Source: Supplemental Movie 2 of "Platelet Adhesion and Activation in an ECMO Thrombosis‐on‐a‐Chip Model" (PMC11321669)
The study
The authors draw human whole blood through microfluidic channels whose base is a medical-device plastic (PVC or polycarbonate), at shear rates modelled on extracorporeal membrane oxygenation (ECMO) circuits, and image platelets on the plastic in real time.

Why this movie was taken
It belongs to the constricting-channel experiments, which mimic blood passing from ECMO tubing into a narrower connector. The wide part (250 µm, left) is run at 1000 s⁻¹; the narrow part (right) matches the 75 µm, 5000 s⁻¹ design, so blood should flow left to right. The base is probably polycarbonate, as in the matching figure; the movie itself does not say. Blood is citrated, from a healthy donor, at 37 °C. Cyan is DiOC6(3), used to label platelets. The black blocks at upper and lower right are outside the channel (PDMS walls). Single-panel confocal fluorescence; clock, read as min:s, runs 00:05 to 10:00. Scale bar 50 µm.

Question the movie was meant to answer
Where do platelets adhere around a constriction with accelerating flow, and how does the adhered material change over 10 min?

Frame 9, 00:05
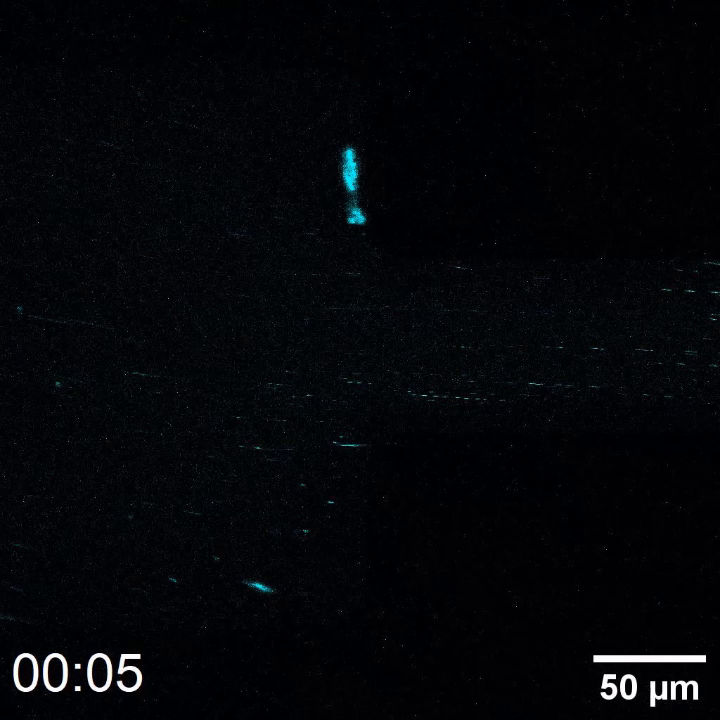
Human platelets are being carried in whole blood from a wide channel into a narrow throat over medical plastic, as when blood passes from ECMO tubing into a connector. Plastic has no endothelium to restrain platelets, and from other work it quickly adsorbs plasma proteins such as fibrinogen and von Willebrand factor (VWF). At high shear, platelet GPIb catches VWF, which accelerating flow can stretch open; integrin αIIbβ3 then firms the attachment and links platelets together. Citrate lowers free calcium, so thrombin and fibrin should contribute little. The experiment asks whether platelets settle before, at or beyond the constriction, and whether their deposits last. DiOC6(3) reports where dye-loaded cells are, not whether they are activated, and it also stains leukocytes.

At five seconds the plastic is nearly bare. Most labelled cells are in transit, drawn out into thin streaks and broken dashes along the flow, especially into and through the throat; a few fainter spots in the wide part could be early attachments or slow cells. The brightest body lies against the upstream face of the upper step, where flow should be slow. It may be a leukocyte or small aggregate, probably stretched by moving during the scan, so one frame cannot establish adhesion.

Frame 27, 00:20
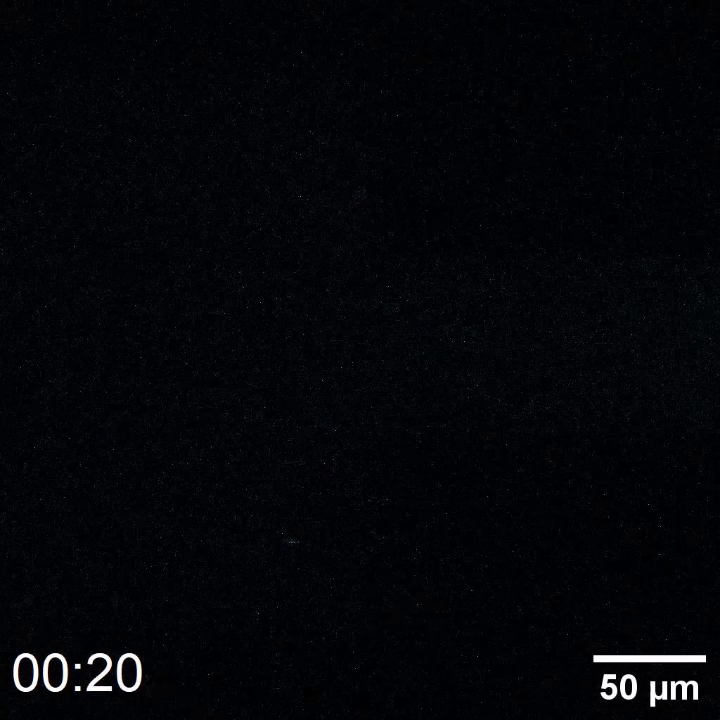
Platelets have not yet built a lasting deposit on the plastic; over these fifteen seconds most labelled cells are still carried past. The bright body at the upper step was gone within five seconds, so it was not firmly anchored and was more likely a leukocyte or small aggregate passing through slow flow. Two faint spots in the wide part seemed to hold their places for about five seconds, which would fit brief platelet tethering, perhaps through GPIb and adsorbed VWF, but their later fate is unclear. By 00:15 many more cells streaked across the wide part and into the throat, with only scattered compact spots.

At 00:20 nearly all signal is lost, including the faint glow that outlined the channel, so this probably reflects a focus shift or refocusing rather than platelets detaching. The earlier rise in streaks could also partly be focal, so neither change measures adhesion.

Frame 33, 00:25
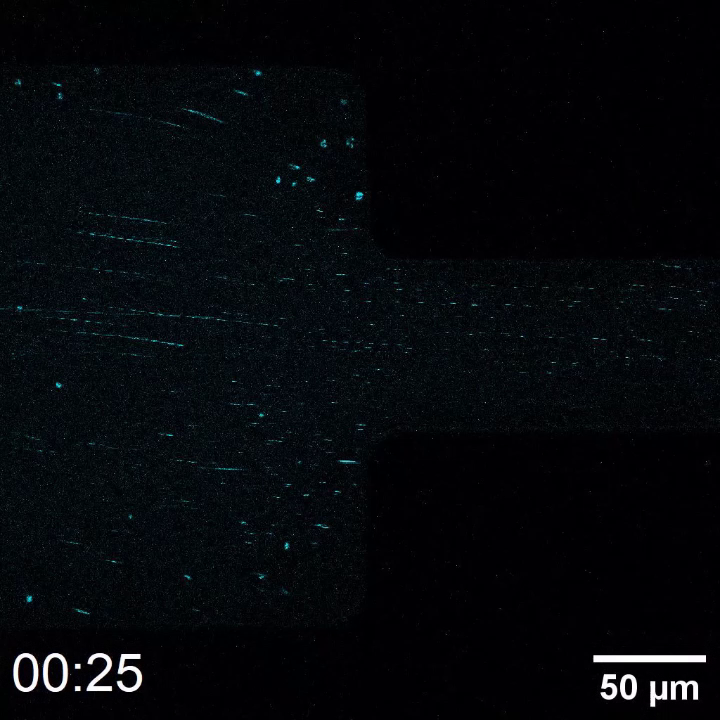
A first sparse set of platelets is touching or lingering on the plastic of the wide part, while most cells still rush past. The returning signal, with the channel outline restored, supports a lapse in focus at 00:20 rather than detachment. The two faint mid-channel spots seen at 00:05 and 00:10 are back in the same places, so these platelets probably stayed attached throughout; the lapse hides when the others arrived. About a dozen and a half compact bodies, mostly 2–4 µm across and so about the size of single platelets, barely moved during the scan. Several gather just upstream of the upper step, where the corner should slow the flow and give receptors longer to bind adsorbed protein. One frame cannot separate firm attachment from slow drift there.

In the throat no compact body stands out, only short, separated dashes, as expected if cells accelerate and each is caught on few scan lines. In the wide part they leave longer slanted tracks, whose tilt partly reflects scanning, so it should not be read as the cells' true path. The system remains at initial contact, with no aggregate yet.

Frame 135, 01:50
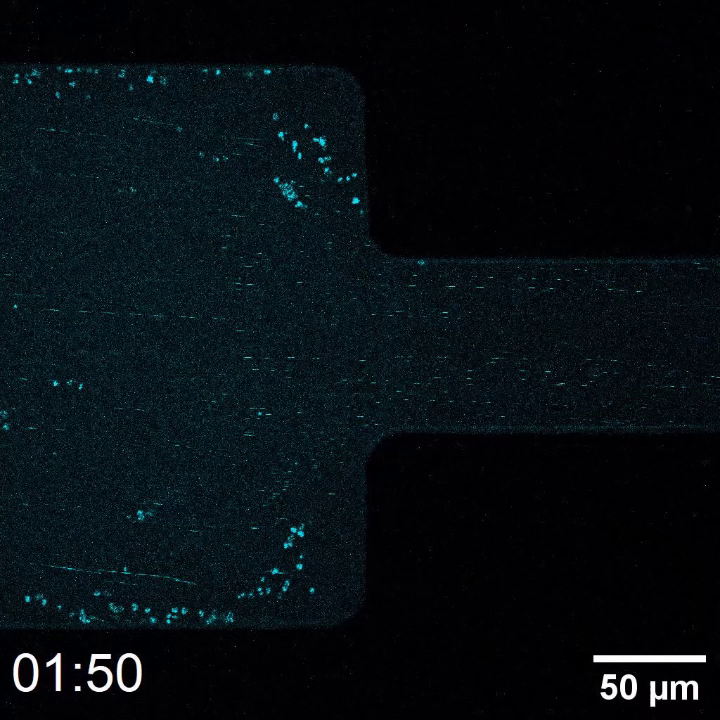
Platelets have moved from first contact to stable adhesion, and they hold in the slower margins of the wide channel. Several cells seen at 00:25 are still in place 85 seconds later, including one near the lower side wall, one against the upper step and the two mid-channel spots first seen at 00:05, so they were anchored, probably by αIIbβ3 on adsorbed fibrinogen. New platelets settle steadily along both side walls and in an arc before each step, leaving the corner itself almost bare. The arcs probably mark where flow is slow enough for bonds to form yet still delivers platelets; in the corner, supply probably fails.

Some arrivals lodge beside attached cells: one mid-channel platelet has gained neighbours just downstream, and a small cluster has formed in the upper arc. In the lower wide part a faint platelet held since at least 00:25 gains one neighbour a few micrometres downstream at 01:45 and a small group by 01:50, so that group was assembled in steps rather than delivered as one aggregate. This fits early recruitment, though most cells remain separate.

Apart from one spot at the throat's upper wall, held since about 00:50, cells still stream through the throat without visible capture, so high shear alone is not enough here so far.

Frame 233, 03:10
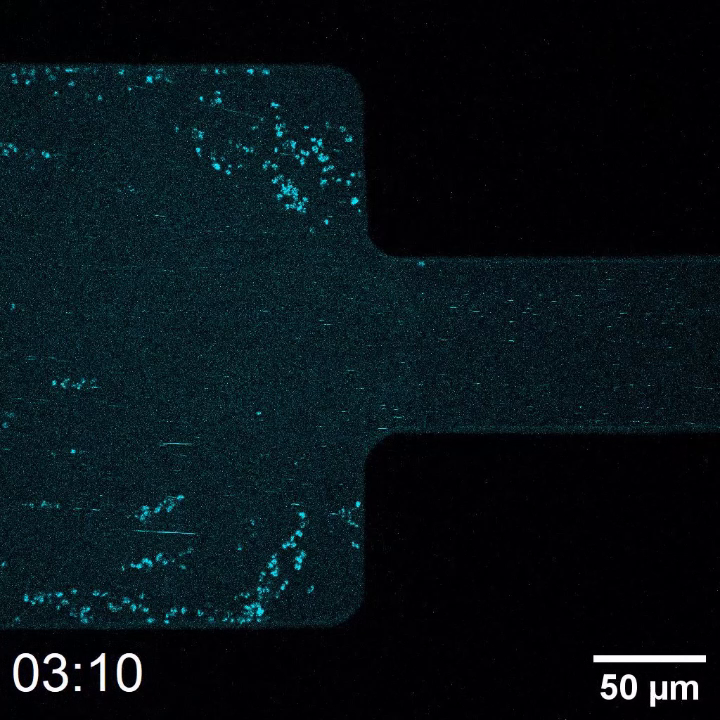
Adhered platelets are now recruiting others, and the deposits lengthen with the flow. In the lower wide channel, the group present at 01:50 grows a downstream tail that slants toward the throat. A second row nearby starts from about one cell around 02:00 and is a string by 02:45. The short mid-channel row also gains members downstream. Probably passing platelets tether to attached ones, or to VWF and fibrinogen held on them, slide, and lodge in their wake; detachment and recapture just downstream would look similar.

Both arcs thicken. A dense cluster forms where the lower arc meets the side wall, and the upper deposit spreads upstream and toward the step. From about 02:45 platelets also hold at the lower step's face, while the corners stay nearly bare.

Not every attachment recruits: a lone mid-channel cell and the one at the throat's upper wall persist without visible growth. The throat and central stream remain almost clear, so deposits still favour the slower approach.

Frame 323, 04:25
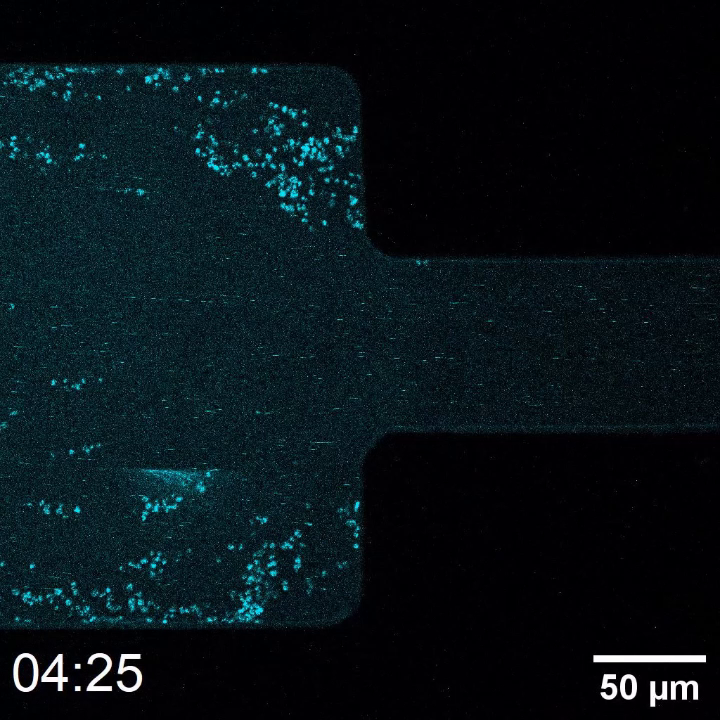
Platelet deposits are now filling in as well as lengthening, while some tails turn over. In front of the upper step, newly held platelets bridge the gaps between small clusters, making a nearly continuous patch that reaches down the step face toward the throat. The lower arc broadens upstream. A mid-channel cell that attached at about 02:45 has gained downstream neighbours by 04:00, whereas another, held alone nearer the throat since 00:25, still has none and grows fainter. Being held is thus not enough to recruit within minutes. A held platelet probably offers a ligand-bearing surface and a slower wake, but local supply or its activation, not measured here, could decide which ones grow.

Growth is not one-way. The short mid-channel row changes members with little net gain behind its anchored first cell, and the lower of the two slanted strings looks shorter and more broken at 04:25, suggesting weakly held tails shed or rearrange.

The diffuse fan beside the upper string at 04:25 may be a leukocyte or aggregate arriving mid-scan, which would explain its sharp edge; one frame cannot show whether it attaches. The throat remains almost bare, with one extra cell beside its upper-wall spot.

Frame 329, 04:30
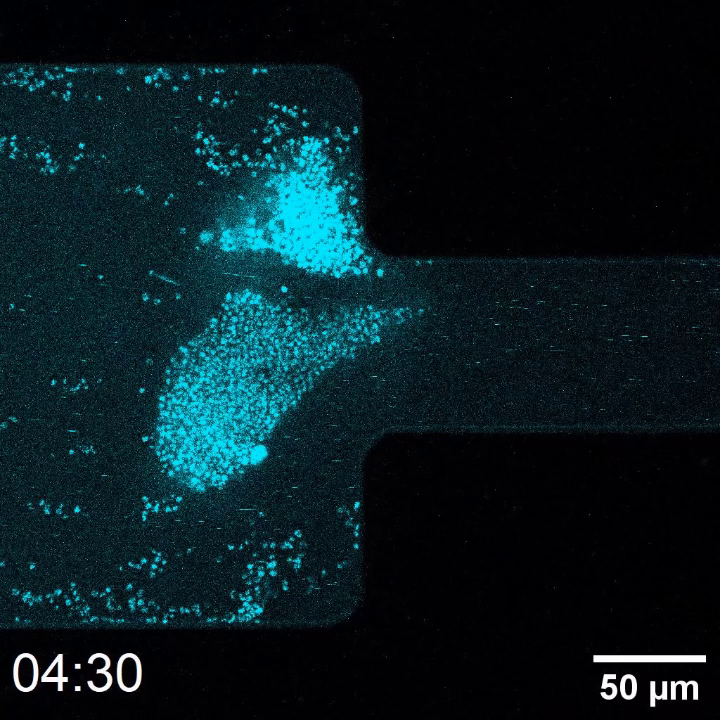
Two large platelet masses have arrived whole at the mouth of the throat, probably as emboli shed from upstream plastic or tubing, or as one that split. In five seconds, hundreds of platelets occupy plastic that was almost bare, far outpacing the earlier cell-by-cell recruitment. Individual platelets look sharp, so the masses were nearly still during this scan.

The upper mass overlies the step deposit, which probably helped catch it through αIIbβ3 bridges. The lower one, over 100 µm long, sits where few platelets had held and tapers into the throat, as accelerating flow would stretch it. A brighter body at its edge may be a leukocyte.

Blood still streaks through the throat, so it is not blocked; slanted tracks suggest some passes between the masses. Side-wall deposits are unchanged. The 04:25 fan now looks like this lower mass arriving mid-scan. Whether either mass stays anchored is unknown.

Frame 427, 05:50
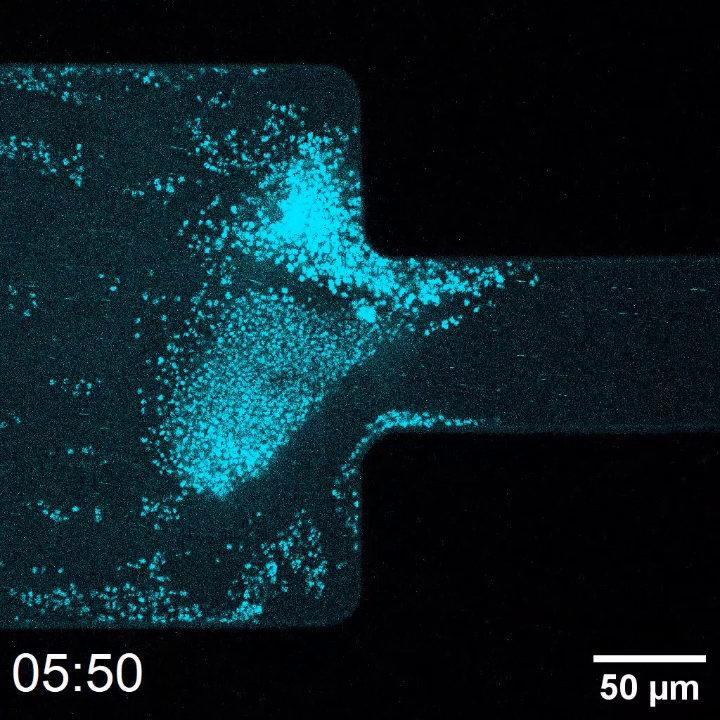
The throat now holds platelets, and both masses have proved anchored, keeping most of their footprint for 80 seconds without creeping downstream as a whole. The upper mass spreads around the step corner mainly between 04:40 and 05:10, and its tail reaches about 75 µm along the throat's upper wall by 05:50. That speed suggests platelets from the mass slide downstream and reattach, joined by passing platelets catching on VWF stretched by accelerating flow; ADP released from the mass could help.

The lower mass instead loses part of its pointed tail, and the bright body at its edge is gone within five seconds, while single platelets gather along its upstream margin. A bright body at the throat's upper wall at 04:35, and others at the mouth around 04:55, also fail to persist as distinct bodies.

From about 05:00, a separate band grows around the lower corner, then along the throat wall and up the step face. The masses probably redirect blood toward this side, bringing more platelets to the wall. The band may sit partly on PDMS rather than plastic. Blood still streaks between the deposits, so the throat remains open.

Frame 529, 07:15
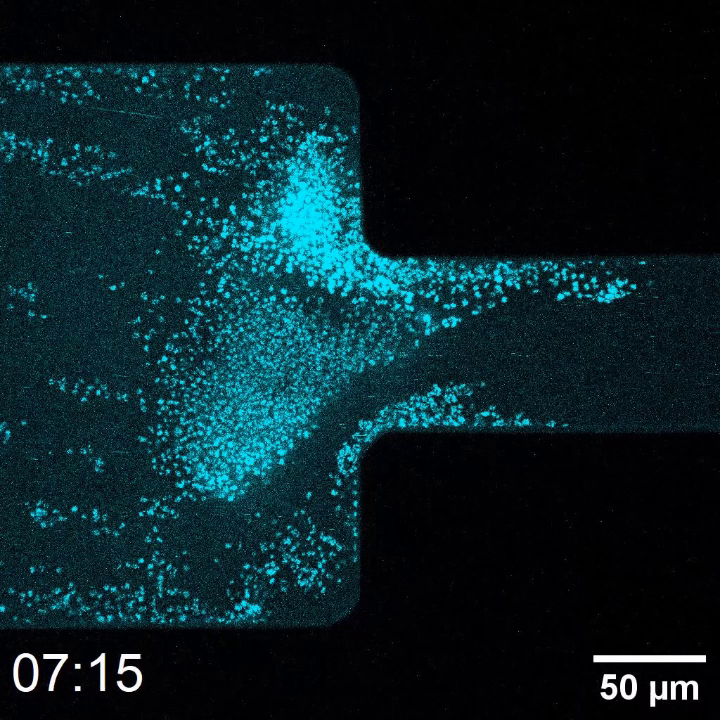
Platelets are now colonising the throat from both corners, while the two masses stay put upstream. The upper tail lengthens from about 75 to 120 µm by 06:15, then its tip stalls; the tail behind becomes sparser and opens a gap. This fits platelets sliding downstream and reattaching, with loss probably balancing capture at the tip.

The lower mass dims by about 15%, but it is not spreading apart: its in-focus platelets stay as numerous and about as closely spaced, roughly 2.5 µm from neighbour to neighbour, as at 05:50. What fades most is the glow among and around them, so the mass is probably losing some platelets lying above the imaged layer, while the layer nearest the plastic stays anchored. Local flattening or a small focus change could add to the dimming.

From 06:15 the lower-corner band widens into a wedge reaching about 20 µm from the wall. Its separate, sharp platelets suggest that much of it is on the plastic, not just PDMS. Blood still streaks through the lane between.

Bright clumps appear on the deposits and are gone within 10–15 seconds, so they are probably leukocytes or small aggregates held briefly. Upstream, the upper mid-channel row extends toward the step deposit.

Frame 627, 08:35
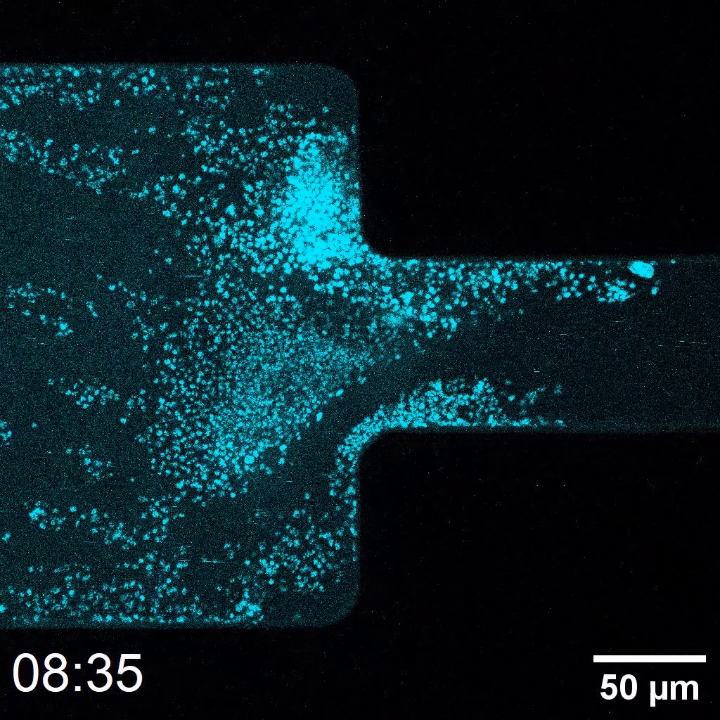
Platelets are now mainly redistributing and infilling; the deposits' front in the throat has nearly stopped advancing. The upper tail gains no more than about 10 µm, and the lower-corner wedge hardly reaches farther but packs more densely around the corner. Capture and loss are probably near balance at the fast-flow tips, while sheltered gaps between held cells keep filling.

The lower mass dims by about a fifth more, yet its in-focus platelets fall by only a few per cent and keep the same spacing, so the loss is probably still mainly from the cells above them. The upper mass's skirt beside the throat thins from about 07:40. Both fit shedding or sliding of loosely held cells over a base that stays, though losses cannot be traced cell by cell.

Bright bodies still arrive and leave: one sits on the bridge between the masses at 07:55, another lies farther downstream at 08:00, and the bridge is occupied again at 08:05 and 08:10 but empty by 08:15. Since the 08:05 body lies upstream of the 08:00 one, these are probably successive arrivals, not one held cell. Another rests at the upper corner at 08:20 and is gone by 08:35. One about 10 µm across now lies near the upper tail's tip, perhaps a leukocyte or small embolus; its anchorage is unproven. Upstream rows gain a few platelets, and blood still streaks through the throat.

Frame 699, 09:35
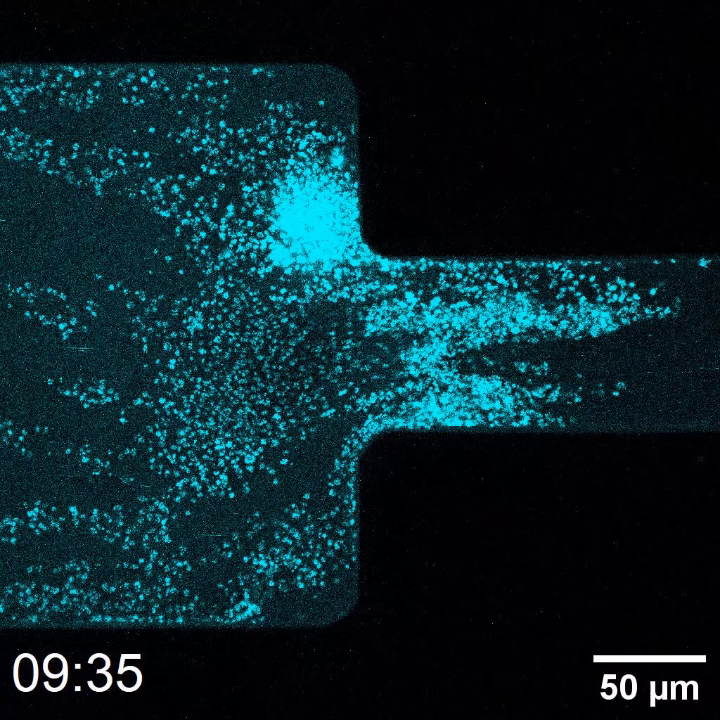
Platelet aggregates are now bridging the throat, so the near-balance at 08:35 was only a pause. By 08:50 a string of clumped platelets lies along the inner edge of the upper tail. Strands then cross the mouth, break up and re-form elsewhere, and by 09:35 a dense deposit joins both walls about 30 µm inside. This shifting suggests weakly held aggregates that slide, shed and are replaced, probably tethered through GPIb to VWF stretched in the narrowed lane. The lower wedge behaves similarly, gaining a dense patch by 09:05, losing it by 09:15 and thickening again.

The lower mass abruptly loses its dense haze between 08:35 and 08:45, just before the string appears, while most of the individual platelets in its imaged layer keep their positions and upstream cells stay sharp. That argues against a focus shift and for an upper layer peeling off a firmer base. The peeled cells may have slid downstream and been caught in the throat. Fresh emboli are also possible: a bright body settles on the upper mass from about 08:40 and that mass grows denser by 08:55. The bright body at the tail tip is gone by 08:40, so it never anchored.

Cells still streak past upstream, so blood probably passes over this bridge; the view near the plastic cannot show full blockage.

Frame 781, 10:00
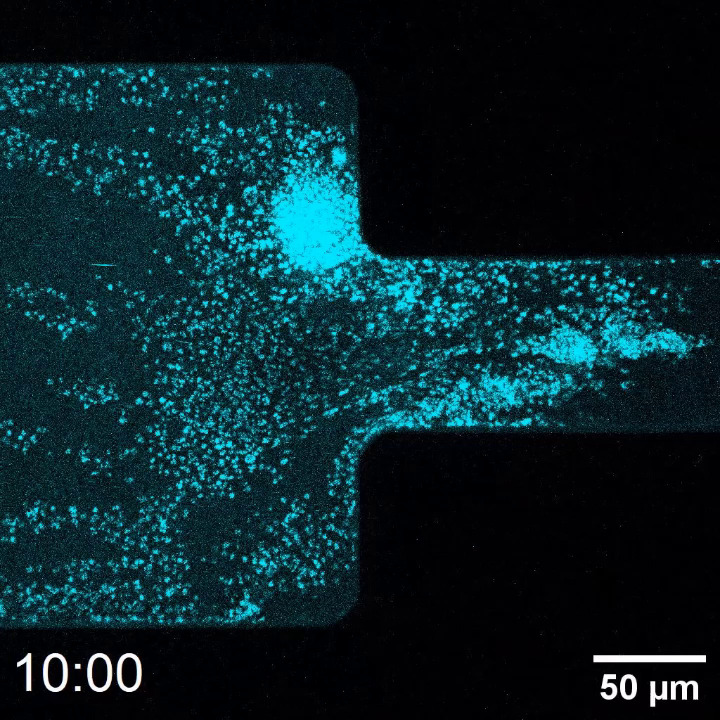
Platelet aggregates in the throat fail to hold as a bridge and are remodelled within seconds, supporting the earlier idea that they are weakly held. By 09:40 a dense clump lies about 90–150 µm inside, where the lane was nearly bare five seconds before, while the inner edge of the upper deposit has thinned; by 09:45 the clump is gone and the bridge is broken. Aggregates then crowd the first 80 µm of the lane by 09:55, and at 10:00 most are gone from there while dense clumps lie in a chain about 75–150 µm inside. The same cycle has thus been seen twice. If these are the same aggregates, they slid tens of micrometres in 5 s, far slower than blood, as if dragged on breaking and re-forming GPIb–VWF bonds; shedding with capture of new emboli would look similar.

Beside this traffic, many individual platelets along the upper wall keep their places; roughly half can be found again after 30 s, so this layer is steadier but also turns over. It is probably anchored by αIIbβ3. Aggregates may fail at their links to one another, to this layer or to the plastic, since the lane they cross held few platelets before. Both the upper mass and upstream rows change little.

By ten minutes, platelets hold lastingly in the slower approach, whereas the throat combines a steadier sparse layer with unstable aggregates that could embolise downstream.

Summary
Platelets attach to protein-coated plastic, hold and recruit others, while flow controls delivery, capture and loss. At 00:05 nearly all cells were passing, though two platelets were already held. By 01:50 single platelets held along the wide channel's side walls and in arcs before each step, while the corners and throat stayed nearly bare. Until 04:25 many of these platelets gained neighbours, mostly downstream, probably through αIIbβ3 bridges and GPIb–VWF tethering. At 04:30 two large masses, probably emboli from upstream, lodged at the throat's mouth. Adhesion then spread into the throat: the upper tail reached about 75 µm by 05:50 and 120 µm by 06:15, and a lower-corner band became a wedge by 07:15. The lower mass dimmed while its in-focus platelets kept their number and spacing, then abruptly lost its haze by 08:45, probably as overlying cells left a firmer base. Strings of aggregates appeared in the throat at 08:50 and bridged it by 09:35. Dense clumps lay farther inside at 09:40 and again at 10:00, each time as the bridge failed. Cells kept streaking past, so complete blockage was not shown.

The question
The movie answers partly. Platelets first adhered in the slower approach, along side walls and before the steps, not in the accelerating throat (01:50). The throat filled only after the masses arrived (04:30), from its corners inward (07:15), so high shear alone did not start visible deposition here. The authors' straight-channel movie agrees: platelets covered about a third of the field at 1000 s⁻¹ but almost none at 5000 s⁻¹ after ten minutes. In their expansion movie, however, some platelets gathered along the narrow part's walls before any mass came, so a mass is not strictly needed. Approach deposits lasted and filled in, whereas throat aggregates repeatedly formed and broke up beside a steadier layer along the wall (09:35–10:00). One constriction run and one plane near the plastic prevent a general rule. Platelet activation, VWF, local shear and deposit height were not measured.

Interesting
First, the arriving masses may have seeded the throat, so a connector could clot by catching upstream emboli. I am confident they arrived suddenly, and a similar mass landed within five seconds (09:20) in the authors' expansion movie, so such arrivals are not unique to this run. I am unsure that they caused the later adhesion. Imaging upstream, or comparing runs with and without added preformed aggregates, would test this.

Second, throat aggregates moved while many platelets along the wall stayed put, suggesting weakly held aggregates beside a firmer layer. I am moderately sure, since 5 s frames cannot separate sliding from replacement. Simulations predict that VWF–platelet aggregates form at high shear, leave the wall once large, and break up (PMC12687593), so such turnover need not require damage or activation. Faster imaging of sparsely labelled platelets, with GPIb–VWF or αIIbβ3 blocked in separate runs, would distinguish the bonds.

Third, the lower mass lost its haze just before the throat aggregates appeared, while its imaged layer mostly kept its place and the upper mass grew denser. Peeling of an upper layer is my preferred reading, but the material was not followed, and fresh emboli could have supplied the throat. Fast z-stacks with P-selectin and PAC-1 (active αIIbβ3) labels, plus local flow mapping, could follow the peeled cells and show whether the base layer is more activated.

